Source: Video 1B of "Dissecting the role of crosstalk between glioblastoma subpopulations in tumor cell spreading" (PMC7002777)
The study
The authors culture human U87 glioblastoma cells engineered to overexpress either wild-type EGF receptor (U87EGFRwt) or the constitutively active deletion mutant EGFRvIII (U87EGFRvIII). They measure cell positions, movement and cell-cell distances, and test how the two cell types influence each other.

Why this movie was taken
It is one of a pair following dividing cells of each type grown separately; the label in the frame says this one is U87EGFRvIII. No drug treatment is mentioned. Cells sit on laminin-coated 24-well plates. Green is a GFP-luciferase reporter with a nuclear localisation signal, delivered by virus to mark nuclei for tracking; not every cell is visibly green. The grey image appears to be transmitted light. Single panel. The methods give a 10x lens, one image every 20 min and 18 h of tracking, but no clock or scale bar is visible in the frames supplied and the file may repeat frames or hold stills. A black circle and black arrows are drawn on; their meaning is not stated.

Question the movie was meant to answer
After a cell divides, how do the two daughter cells move relative to each other over time?

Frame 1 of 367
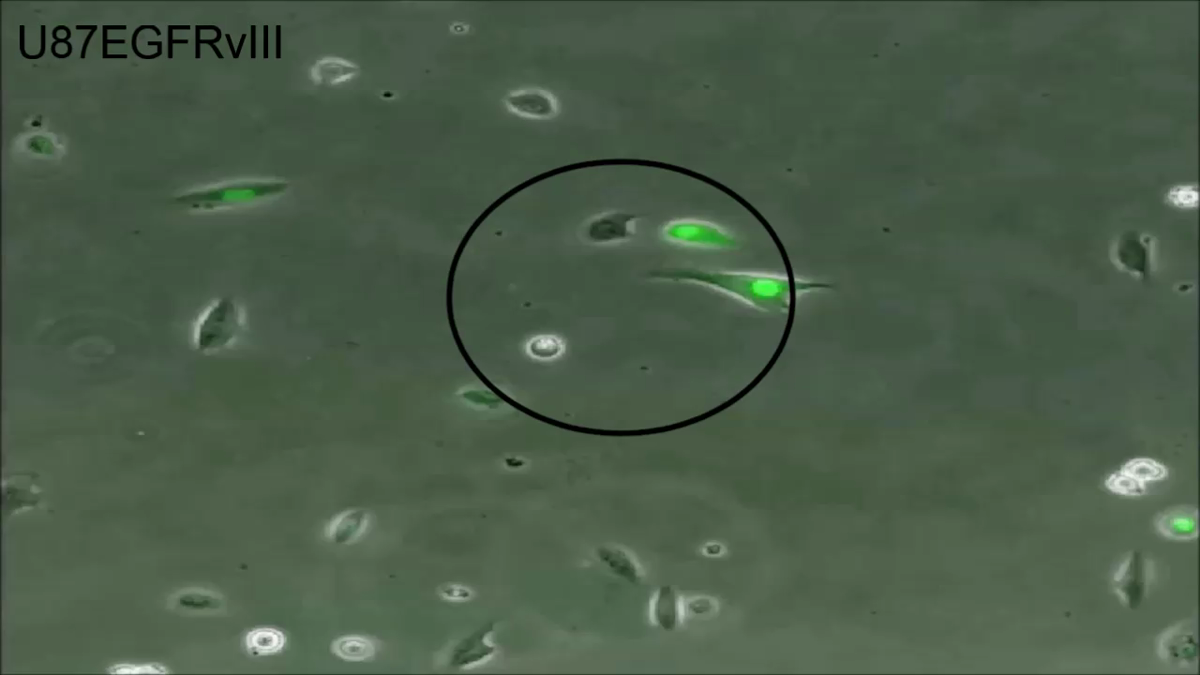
These are human U87 glioblastoma cells carrying EGFRvIII, a receptor that lacks part of its ligand-binding domain. In other work it signals weakly but persistently without EGF, feeding PI3K and MAPK pathways that support growth and motility. On laminin, integrins give the cells traction: actin pushes out a leading process, adhesions form beneath it, and myosin contraction draws the rear forward. To divide, an adherent cell normally loosens its adhesions, rounds up, splits, and its daughters respread. The experiment asks whether those sisters then stay together or part.

The culture is sparse, and most cells sit alone with free laminin around them, so a daughter's path should be little constrained by crowding. Many cells are spread and spindle-shaped, consistent with a polarised, migratory state. Inside the circle, one strongly GFP-positive cell stretches long, thin processes from both ends, while a shorter positive cell and an unlabelled one lie close by. GFP is concentrated in the nuclei, with weaker signal in the cell bodies.

Round, refractile cells, including one in the circle and a touching pair elsewhere, could be mitotic, newly divided, loosely attached or dying; a still cannot distinguish these. No division is identifiable yet, nor can the neighbours be called sisters.

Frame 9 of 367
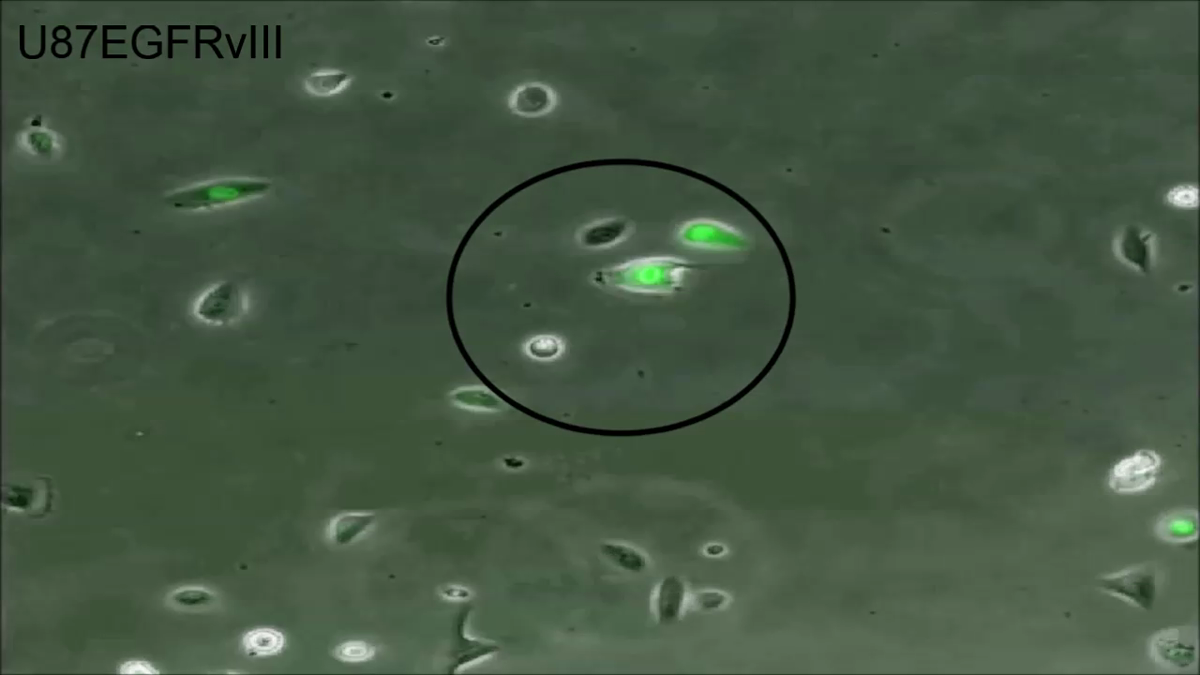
The strongly GFP-positive cell has migrated by throwing its body forward along its own leading process. Its nucleus now lies where the tip of the long process was, and the stretched body has shortened and thickened. Myosin II contraction, with release of rear adhesions, probably pulled the nucleus and cytoplasm up to the front. The thin strand trailing behind fits a tail still being retracted, and the uneven opposite end may be a new protrusion.

The shortening and brighter phase edge could also be the start of mitotic rounding, but GFP is still concentrated in one compact nucleus. An NLS reporter normally spreads through the cell when the nuclear envelope breaks down, so this cell has probably not entered prometaphase.

Its two neighbours shift far less, so motility varies between cells. The refractile cell in the circle stays put and round, making ordinary migration unlikely. Above the circle, an unlabelled cell has rounded up, possibly for mitosis, but no division is visible.

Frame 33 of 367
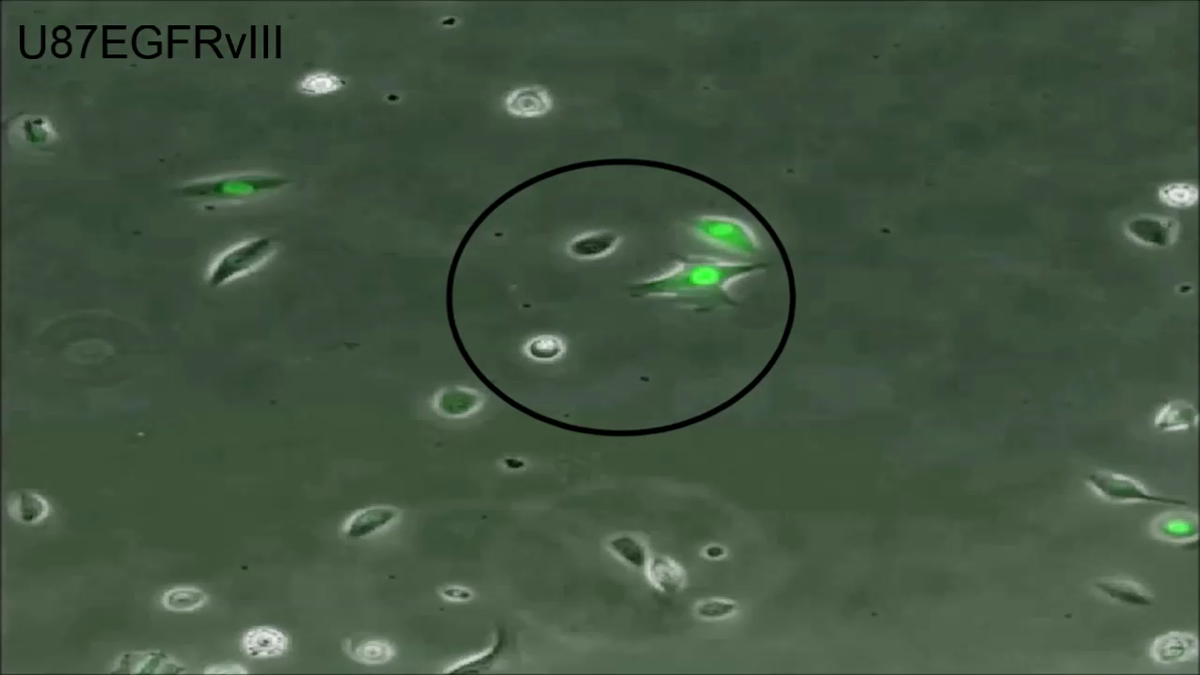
The strongly GFP-positive cell shuttles rather than migrating persistently. After its jump forward, its nucleus crept steadily back toward the strand it had left behind, recovering nearly half the distance, as several processes spread from the body. Competing protrusions probably pull against one another, with whichever adhesions hold best setting the direction. My earlier reading of that strand as simply a retracting tail was too simple. The file briefly replays the opening image in this interval, so the sudden full return it shows is not cell movement. Respreading around one compact GFP nucleus also argues against mitotic rounding.

The clearest sister-like behaviour is outside the circle, near the opposite edge of the field from the spindle-shaped GFP cell. The touching refractile pair flattened, elongated and separated. One cell now has a long process, and the other has moved off toward the edge of the field and become compact. This fits daughters rebuilding adhesions and moving apart after cytokinesis, although the division itself was not seen.

The cell above the circle stayed round without dividing, which leaves mitosis possible but unsupported. Lower down, two initially separate cells now touch, so contact alone does not identify sisters.

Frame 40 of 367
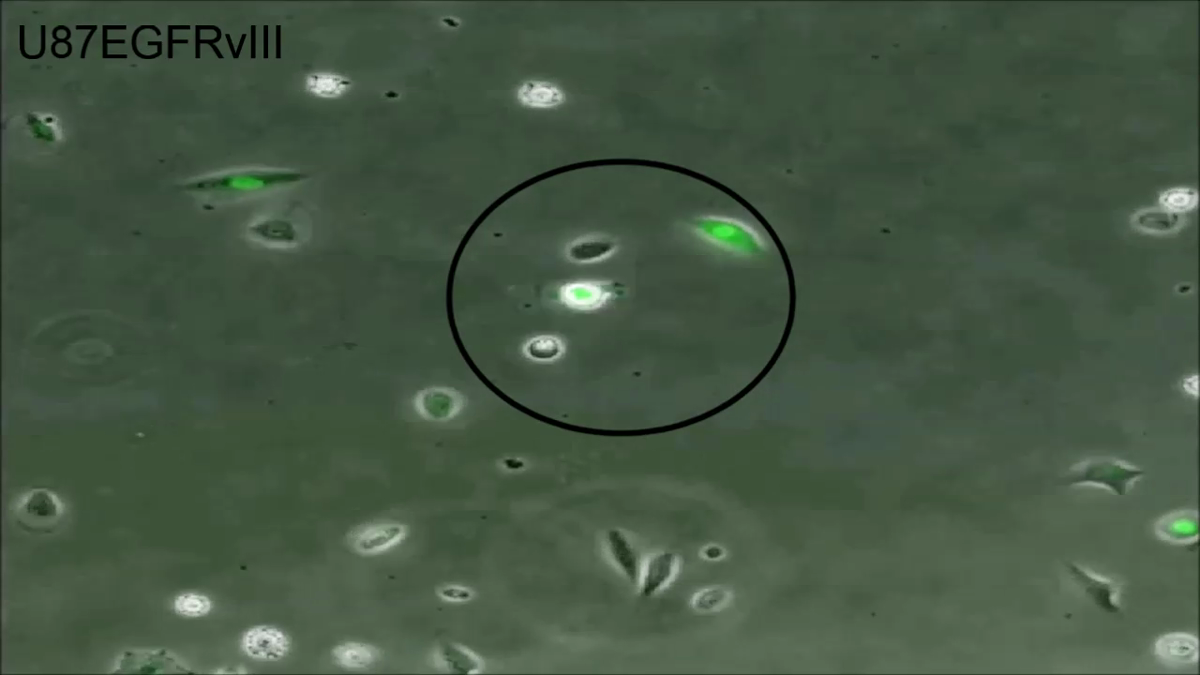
The strongly GFP-positive cell has given up its spread shape and rounded up, the strongest candidate for mitotic entry so far. It first drew its side processes into a long bipolar spindle. Its nucleus then travelled away from the shorter positive neighbour, past the former tip of the process on that side, and the body became compact and highly refractile. Thin remnants flanking it are probably retraction fibres still holding laminin. In mitosis, adhesion loss, cortical myosin tension and osmotic swelling drive rounding. However, GFP remains in one central patch, so envelope breakdown is not demonstrated; abrupt contraction or detachment could look similar. My case against mitosis applied only to the earlier respreading.

The shorter positive neighbour hardly moved, so their widening gap reflects one cell's migration.

The possible sister pair keeps dispersing: one member has moved to the edge of the field and is passing out of view, widening their gap by at least a third, while the other replaced its long process with several short protrusions, suggesting repolarisation. The elongated cell below them was separate from the start and is not part of the pair. The lower touching cells both became spindle-shaped but remained close.

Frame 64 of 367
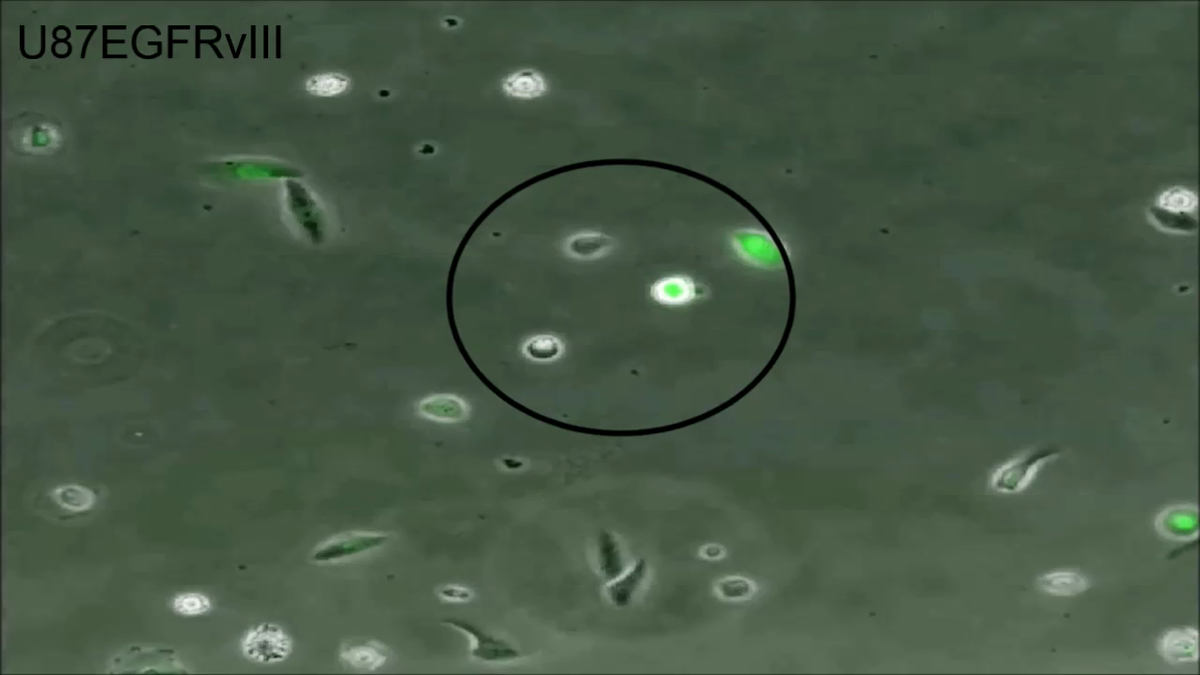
The strongly GFP-positive cell did not divide after its last rounding: it flattened again around a single GFP nucleus, so that mitotic-entry reading was wrong and rounding alone is a poor sign of mitosis here. It respread with a forked front, resolved into a long bipolar spindle, then abruptly collapsed into a refractile ball near the tip of the process facing the shorter positive cell, reversing its direction. Two explanations fit. Both ends may have gripped laminin while tension built, until the weaker adhesions failed and myosin pulled nucleus and body to the holding end. Or the cell may be rounding for mitosis, when adhesions are dismantled and cortical tension rises; this ball is more even than the last one, with fewer remnants around it. The compact central GFP patch cannot decide between them.

Of the possible sisters, one has left the field. The other passed through spindle, three-cornered and rounded shapes while moving toward the circle, with a process trailing behind it. The lower touching pair now overlap. The unlabelled cell near the spindle-shaped GFP cell extended, met its end and elongated; they began apart, so this contact is an encounter rather than a division.

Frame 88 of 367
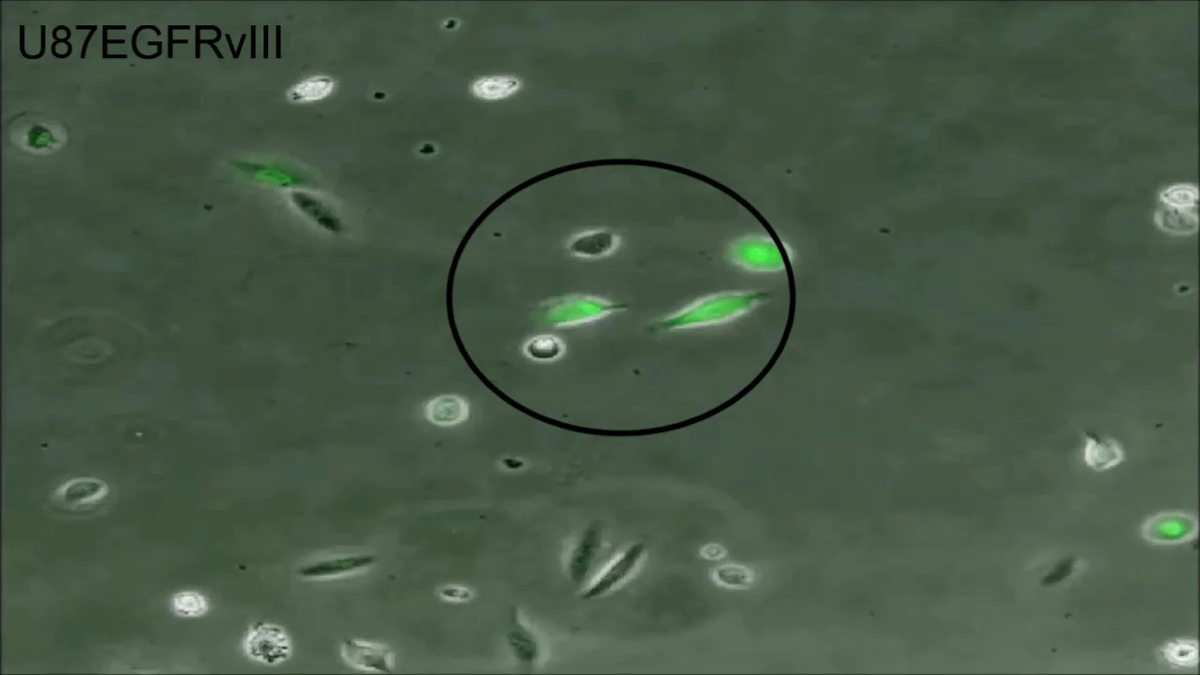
The strongly GFP-positive cell has divided, and its daughters have already parted. It stayed round in place through the next image, then became two touching refractile cells, each with its own GFP signal, as expected once a cleavage furrow splits the cell and nuclei re-form. The last rounding was therefore mitotic, and the central GFP patch was a poor test of envelope breakdown in so compact a cell.

The daughters flattened while still touching, each sending out protrusions, then became separate spindles. Integrins probably re-engaged laminin as cortical tension relaxed, letting actin-driven fronts pull them apart. Separation was quick and unequal, roughly along the division axis: one daughter travelled toward the refractile cell, while its sister mainly elongated. Their facing thin processes are probably trailing tails; no midbody bridge is resolved.

The remaining member of the earlier touching pair has turned back toward the field edge. The lower overlapping pair has separated slightly.

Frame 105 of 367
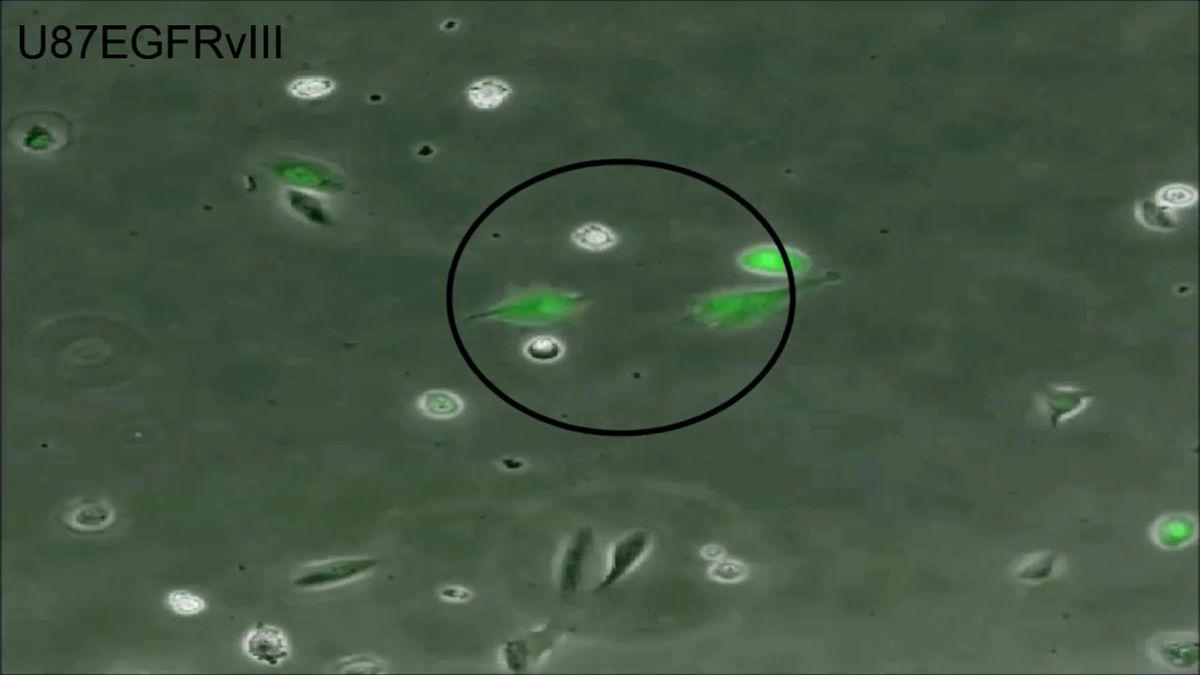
The sisters are now actively migrating apart, each behind a new process pointed away from the other, and the gap between their nuclei has grown by roughly half. The fronts came first: both daughters threw out a long outward process, then their bodies followed. This fits actin-driven protrusion gripping laminin before myosin brings up the nucleus. The right-hand sister's facing tail shortened as its body advanced, supporting the trailing-tail reading; the other keeps a short process there. Both now contribute, so the earlier unequal separation was temporary. Already out of contact, they probably keep a polarity set during post-mitotic respreading, though chance divergence is possible from one pair.

Both also flattened, which probably explains their dimmer GFP. The outward process of one passes close beside the shorter positive cell.

The remaining member of the earlier touching pair stretched a long process toward the circle and then pulled its body along it, the same front-first cycle. The unlabelled cell in the circle has rounded up, but that alone does not indicate mitosis.

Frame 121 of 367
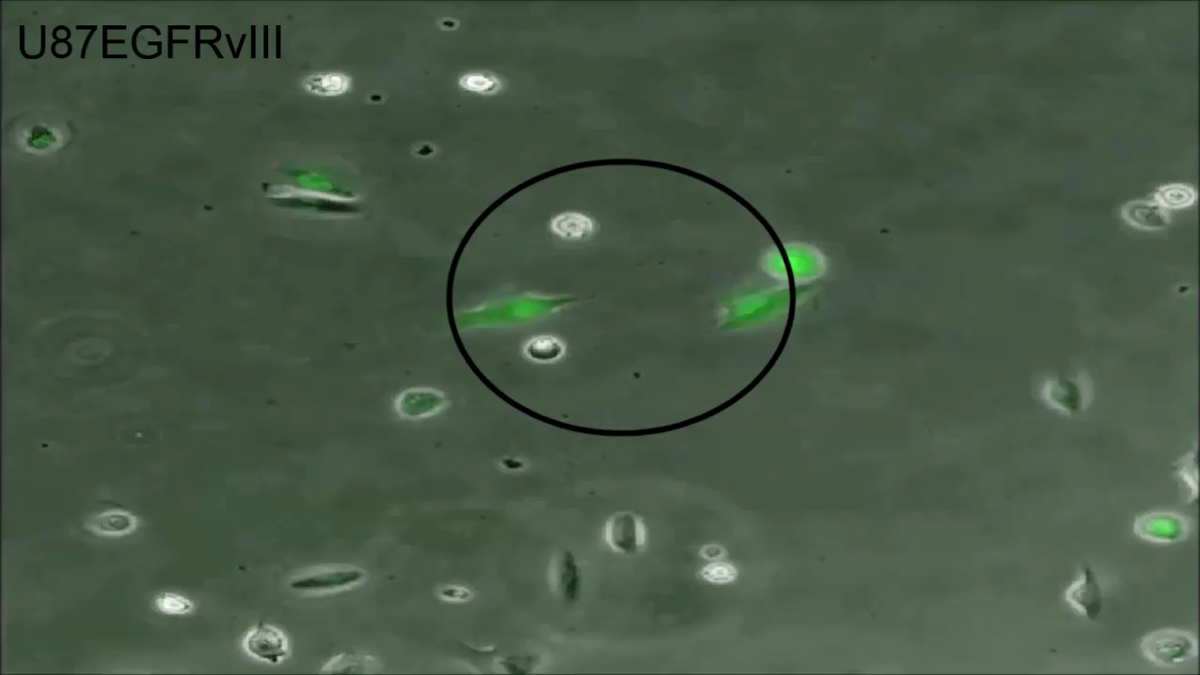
The sisters keep separating through uneven steps: the gap between their nuclei widens by between a fifth and a quarter, with both daughters ending up contributing about equally. The left-hand daughter's nucleus advanced steadily behind its outward process. That process reached beyond the circle and then partly shortened while the opposite tail lengthened, so its adhesions probably hold at both ends. The other daughter's nucleus barely moved at first, then drew in its rear and jumped outward, although its front process also shortened. This fits delayed rear release under myosin tension, without persistent forward protrusion.

The shorter positive neighbour, alongside that daughter's process, shifted outward and rounded up. It could be entering mitosis or just losing adhesion; the daughter's contact may contribute, but one encounter cannot show this. The unlabelled cell in the circle flattened briefly and re-rounded, so it is viable enough to respread and its rounding looks like an adhesion cycle rather than mitosis.

The remaining member of the earlier touching pair became a compact oval and hardly moved, while one of the lower pair rounded without visibly dividing.

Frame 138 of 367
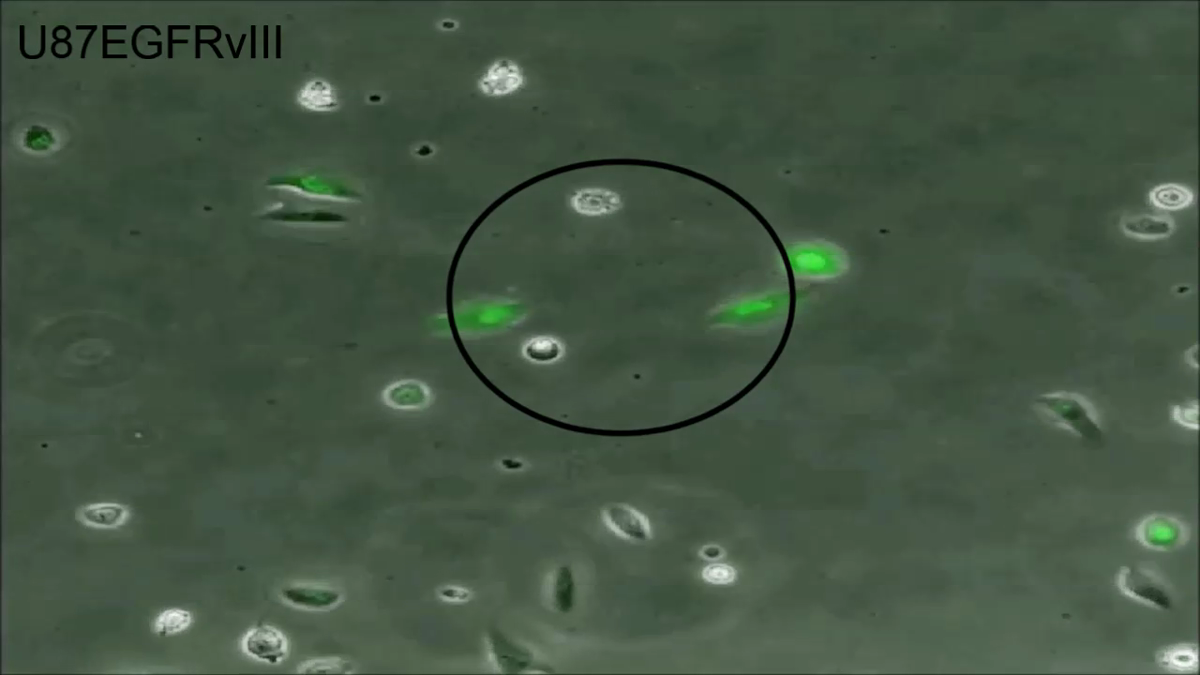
The left-hand sister keeps moving away, now completing the rear release that was pending. Its nucleus crept outward while the facing tail stayed anchored and stretched slightly; the tail then retracted abruptly, leaving a shorter, compact cell with its front beyond the circle. This fits tension building against rear adhesions until they gave way. The other sister's nucleus ended almost where it began and its facing end lengthened a little, so the gap, wider by roughly an eighth, is this time one daughter's work.

The shorter positive neighbour edged outward but stayed round, with one bright nuclear patch and no furrow. Mitosis remains unproven, and the nearly stationary sister beside it may be impeded by contact, though that is a guess.

Rounding elsewhere proved reversible: the unlabelled cell in the circle briefly spread, shifted and rounded again, while a weakly positive cell beyond the right-hand sister, the one left from the early touching pair, rounded, elongated, then swung its long axis, suggesting unstable polarity. The spindle-shaped GFP cell and its unlabelled partner have begun separating, so their encounter was not lasting adhesion.

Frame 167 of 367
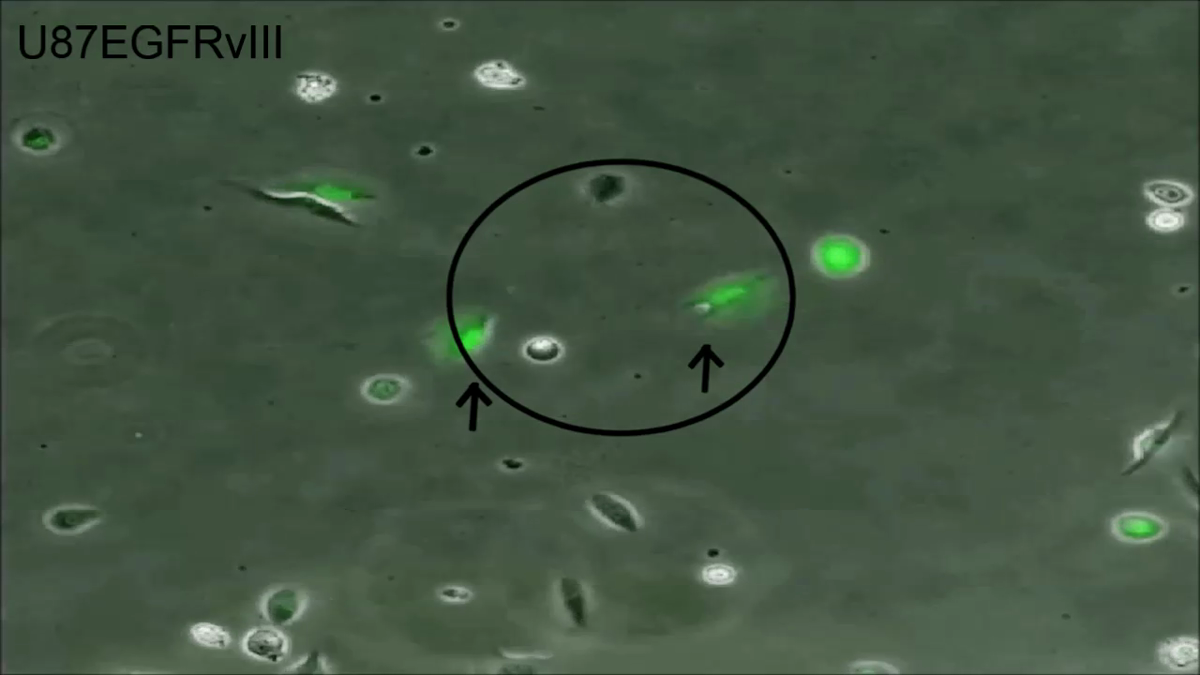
The sisters have stopped dispersing: the gap between their nuclei first widened by about a tenth, then fell back to where it began because both now drift the same way. The left-hand daughter spread a broad outward lamella, then drew it back into a compact shape while its nucleus slid back and stalled, so that front probably failed to hold. The other daughter reversed, pulling its outer end away from the round positive neighbour and creeping toward its sister's side. Their post-mitotic polarity therefore persists only for a while. The arrows that have appeared beneath them support the sister identification.

The reversal could be contact inhibition of locomotion. The weakly positive cell farther right hints similarly: its long process met one from a neighbour, then both withdrew and it rounded before re-extending along a new axis.

The round neighbour's GFP patch looks broader at times but still stands out from the cell body, and no furrow shows, so envelope breakdown is not demonstrated. The unlabelled cell in the circle has respread and stayed flat.

I was premature about the spindle-shaped GFP cell: its partner shortened, then re-extended alongside it, so contact resumed.

